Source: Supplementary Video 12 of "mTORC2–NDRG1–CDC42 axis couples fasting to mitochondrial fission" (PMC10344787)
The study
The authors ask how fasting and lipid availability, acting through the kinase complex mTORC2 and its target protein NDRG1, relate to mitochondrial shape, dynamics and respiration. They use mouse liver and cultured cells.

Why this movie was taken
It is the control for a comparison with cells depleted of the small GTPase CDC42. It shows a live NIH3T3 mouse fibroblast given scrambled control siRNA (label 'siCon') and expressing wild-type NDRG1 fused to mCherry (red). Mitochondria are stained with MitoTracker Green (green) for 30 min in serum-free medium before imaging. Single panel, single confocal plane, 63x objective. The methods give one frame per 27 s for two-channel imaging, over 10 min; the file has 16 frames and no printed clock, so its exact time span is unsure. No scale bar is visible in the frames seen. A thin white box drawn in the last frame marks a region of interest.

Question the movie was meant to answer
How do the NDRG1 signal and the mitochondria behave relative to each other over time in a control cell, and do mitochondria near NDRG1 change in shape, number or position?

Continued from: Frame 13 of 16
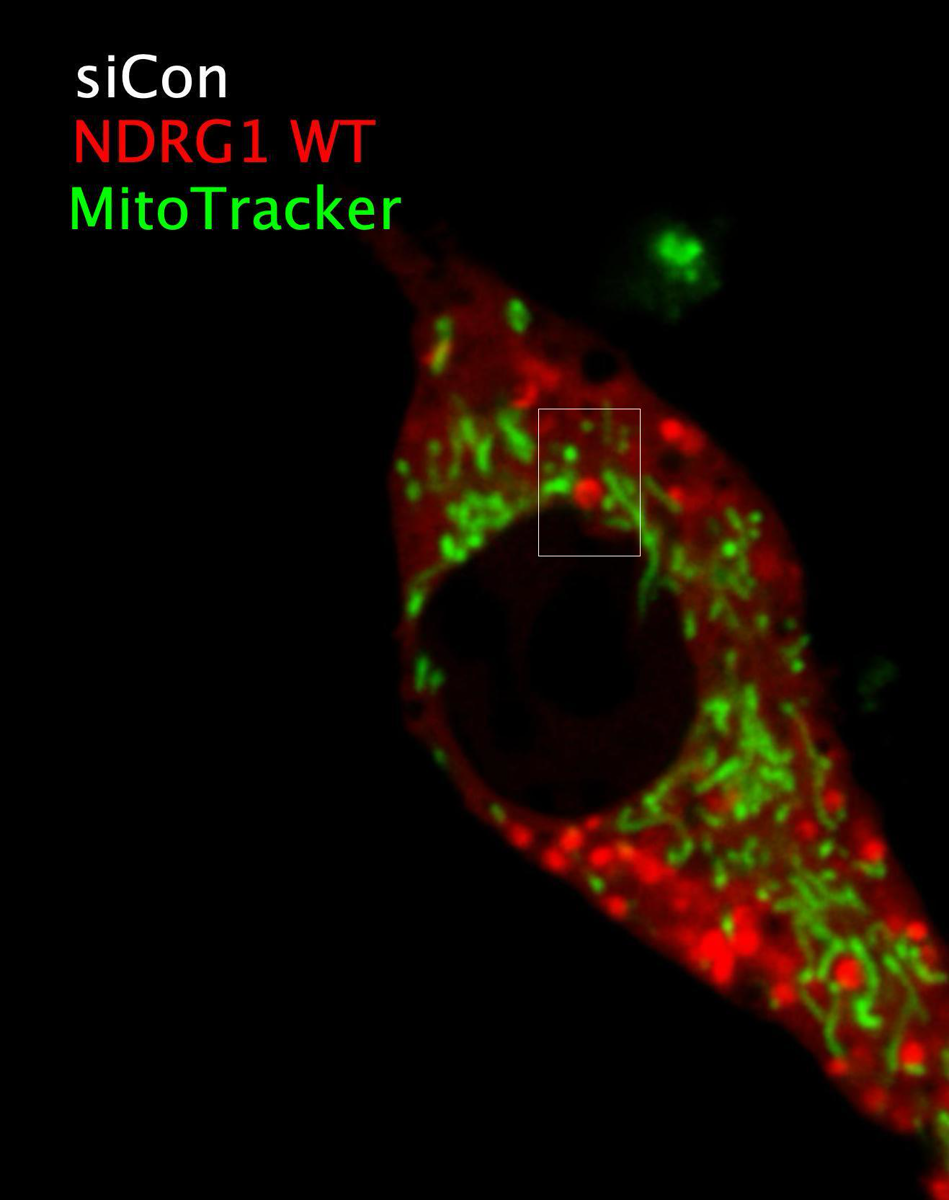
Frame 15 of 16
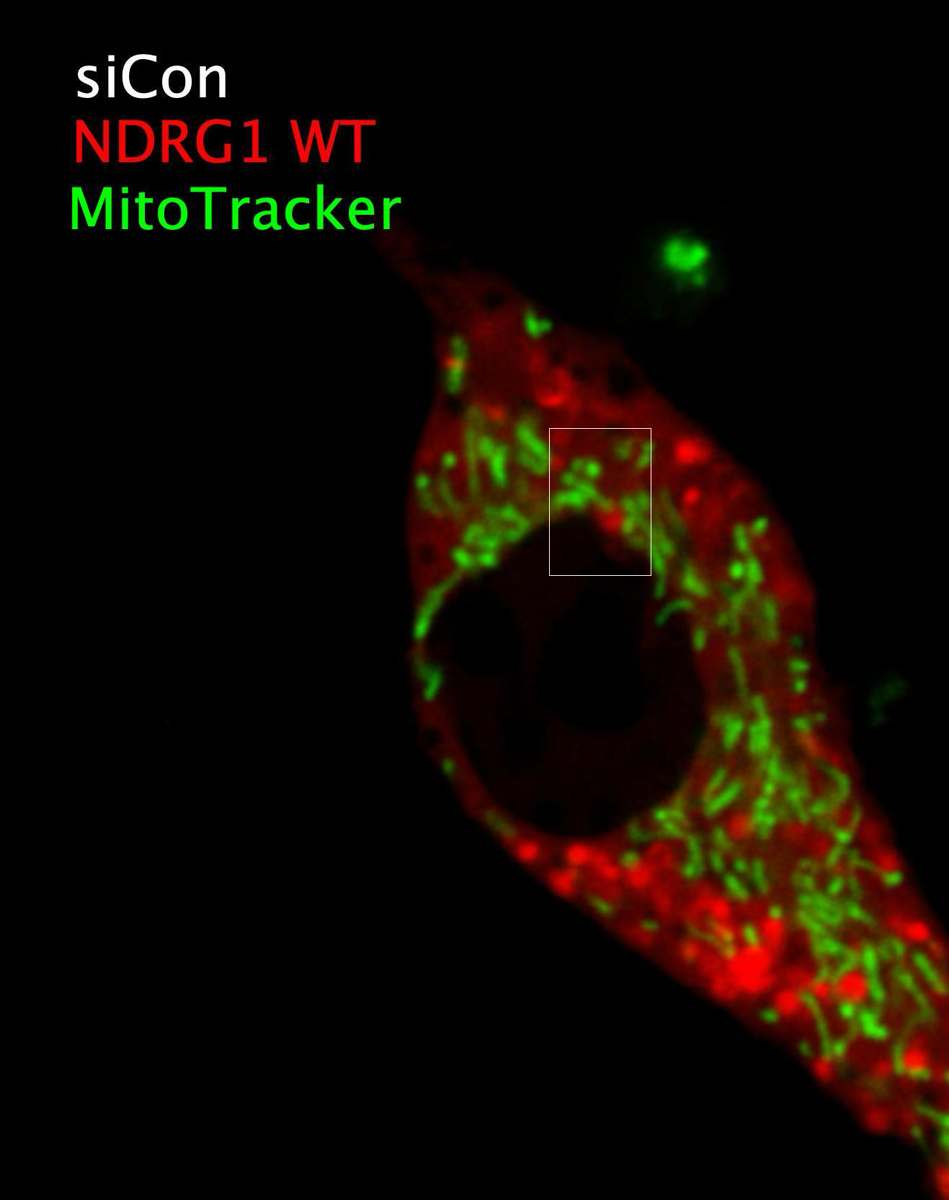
Mitochondria around the extension's NDRG1 body open their arc on one side while the body stays among them: the limb facing the NDRG1-rich pack breaks up into short pieces and dots, but the long rod on the other side and a piece across the top remain beside it. Division beside NDRG1 could do this; uncurling or tilting out of plane is equally possible, as no single cut is seen. The encirclement is loosened rather than lost.

At the boxed site, the NDRG1 body shifts along the nuclear edge toward the rods and becomes smaller and dimmer, more than the cell's gradual mCherry fading explains, so it is probably slipping partly out of focus. The mitochondrial cluster extends a thin tail to the body, and faint signal reaches toward the rods. The division candidate survives but is weaker, since a continuous mitochondrion partly out of plane could give this picture.

In the NDRG1-rich pack, the largest bodies crowd into a mass in which single spheres can no longer be told apart, while a thin mitochondrion comes into view beside it. Whether they fuse or only touch cannot be judged yet. Toward the protrusion, NDRG1 narrows to a band across the middle of the rod it overlaps, which still shows no break.

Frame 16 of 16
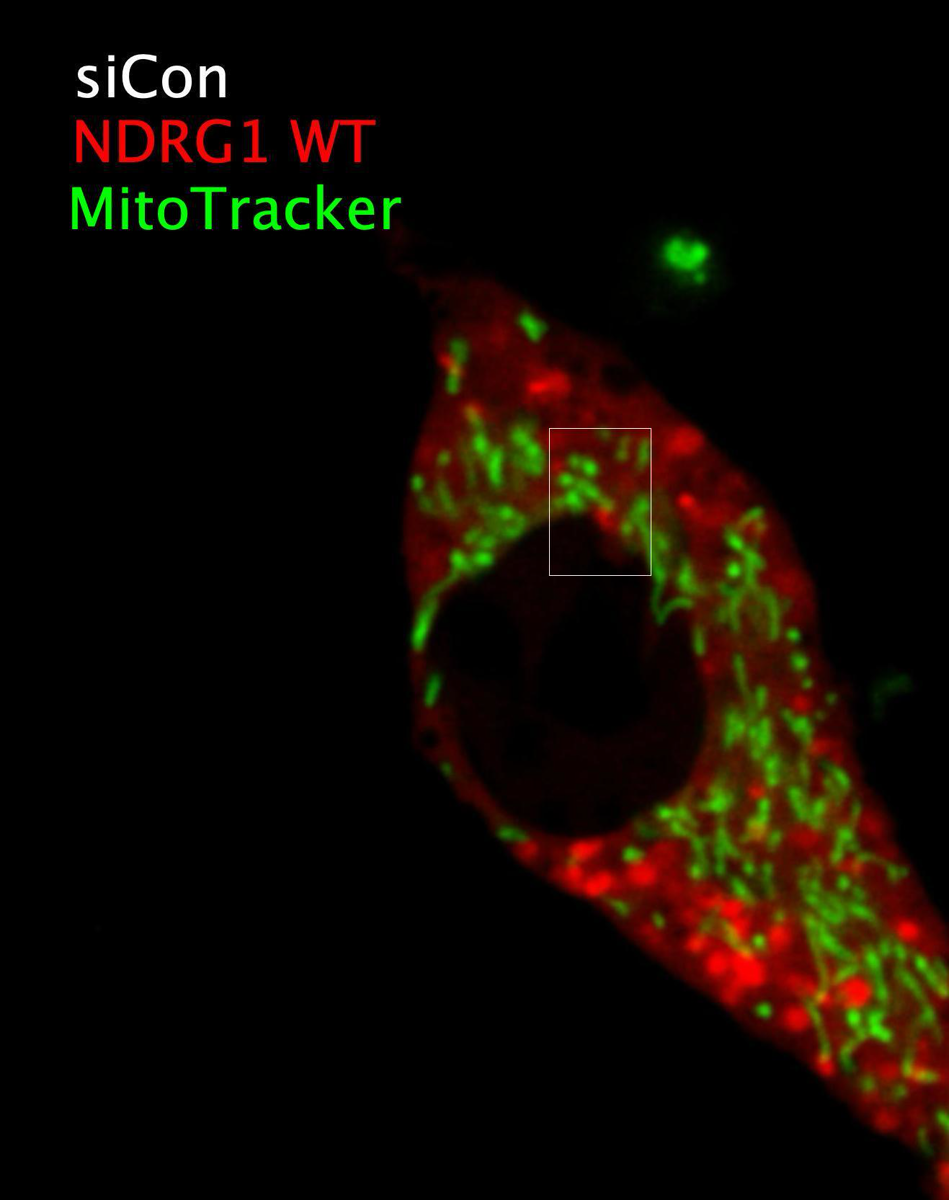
Mitochondria and NDRG1 bodies end the movie still exchanging neighbours. In the extension, a thin mitochondrion now runs from the crowded tubules past a small NDRG1 spot, lining up with the curved tubule already seen there, which ends at another NDRG1 body by the cell margin. End-to-end fusion at the spot is possible, but a tubule tilting into focus is simpler over one interval. Toward the protrusion, the rod crossed by an NDRG1 band is slightly bent and narrower at that point, yet MitoTracker still runs through it. This could be an early constriction or only NDRG1 lying over a bend, and no division is seen before the movie ends.

At the boxed site, the bead-like pieces of the mitochondrial cluster stand out more clearly and its tail still touches the NDRG1 body, now small and dim at the nuclear edge. The signal toward the rods stays faint, so the division candidate persists without a traceable parent.

The pack's largest mass comes apart into separate spheres, so its crowding was mostly clustering rather than fusion. In other cells, tethered lysosomes likewise usually part without fusing [PMC9437119], though these bodies may not be lysosomes.

Overall, this control cell shows repeated, sometimes prolonged proximity and possible division beside NDRG1, but not that NDRG1 causes it.

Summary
This fibroblast keeps two mobile organelle populations in changing contact: mitochondria, which likely balance fusion, division and transport, and round NDRG1 bodies, probably endosomes. In other cells NDRG1 sits on Rab4a recycling endosomes, and its fractions carried Rab7 but not the lysosomal marker LAMP1 [PMC1952073]. Times assume 27 s per frame, giving about 7 min in all; the true span is uncertain.

At the start, mitochondria are mixed rods, tubules and loops, while NDRG1 fills the cytoplasm, is low in the nucleus, and concentrates in bodies at the base of the extension. By about 2 min (frame 5), one body at the nuclear edge and one in the extension have mitochondrial neighbours. The nuclear-edge body then moves nearly its own diameter along the nucleus (frames 5–7) and sits under a mitochondrial bridge. By 3.5 min (frame 9), mitochondria nearly encircle the extension's body. The bridge overlaps the nuclear-edge body in frame 10 and is gone by 4.5 min (frame 11), leaving two groups with NDRG1 between them. The extension's mitochondria become longer curved tubules by 5.5 min (frame 13), then the arc opens on one side. The NDRG1 pack repeatedly clusters and separates without evident complete fusion.

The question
The movie answers it partly. NDRG1 bodies and mitochondria meet repeatedly, and some associations last minutes (frames 5–16). Nearby mitochondria do change shape and position: they surround the extension's body increasingly from frame 5 to frame 10 and loosen by frames 15–16. The boxed site offers the best division candidate: a bridge continuous in frames 5–9 vanishes by frame 11, with both sides still bright, and stays undetectable to frame 13. Faint signal between the groups returns in frames 14–16, and the cluster's tail reaches the body, so one mitochondrion partly out of plane remains possible and a change in number is unproven. Near the protrusion, a rod overlapped by NDRG1 in frames 12–16 bends and narrows slightly by frame 16 but does not break. Rearrangements also occur away from NDRG1 bodies, so proximity is neither clearly sufficient for division nor needed for remodelling. One control cell cannot show causation or CDC42 dependence.

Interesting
1. Mitochondria stay curved around one persistent NDRG1 body in the extension, which turns oval in frames 7–8 and rounds up again. This could reflect tethering, or just crowding on shared tracks. Association is fairly certain, tethering is not. Fast volumetric super-resolution imaging with endosome, lysosome and ER markers, and correlative electron microscopy, would test it.

2. The broad end's main protrusion retracts, mostly in frames 2–5, while a thin, dim side process persists. From frame 11, mitochondria at that end look shorter and dim by about a quarter, while those in the extension barely dim. Retraction could reorganise the tracks or lift that end out of focus, so real fragmentation is unproven. I am fairly sure of the retraction and the dimming, unsure of their cause. Volume imaging, lower light doses, serum controls and microtubule labelling would separate these.

3. Round cytoplasmic voids exclude both signals, including one near the broad end's margin in many frames. They could be lipid droplets or fluid-filled vacuoles, the former relevant to lipid supply. The voids are clear, their identity a guess. A neutral-lipid dye, compared with fluorescent dextran uptake, would distinguish them.

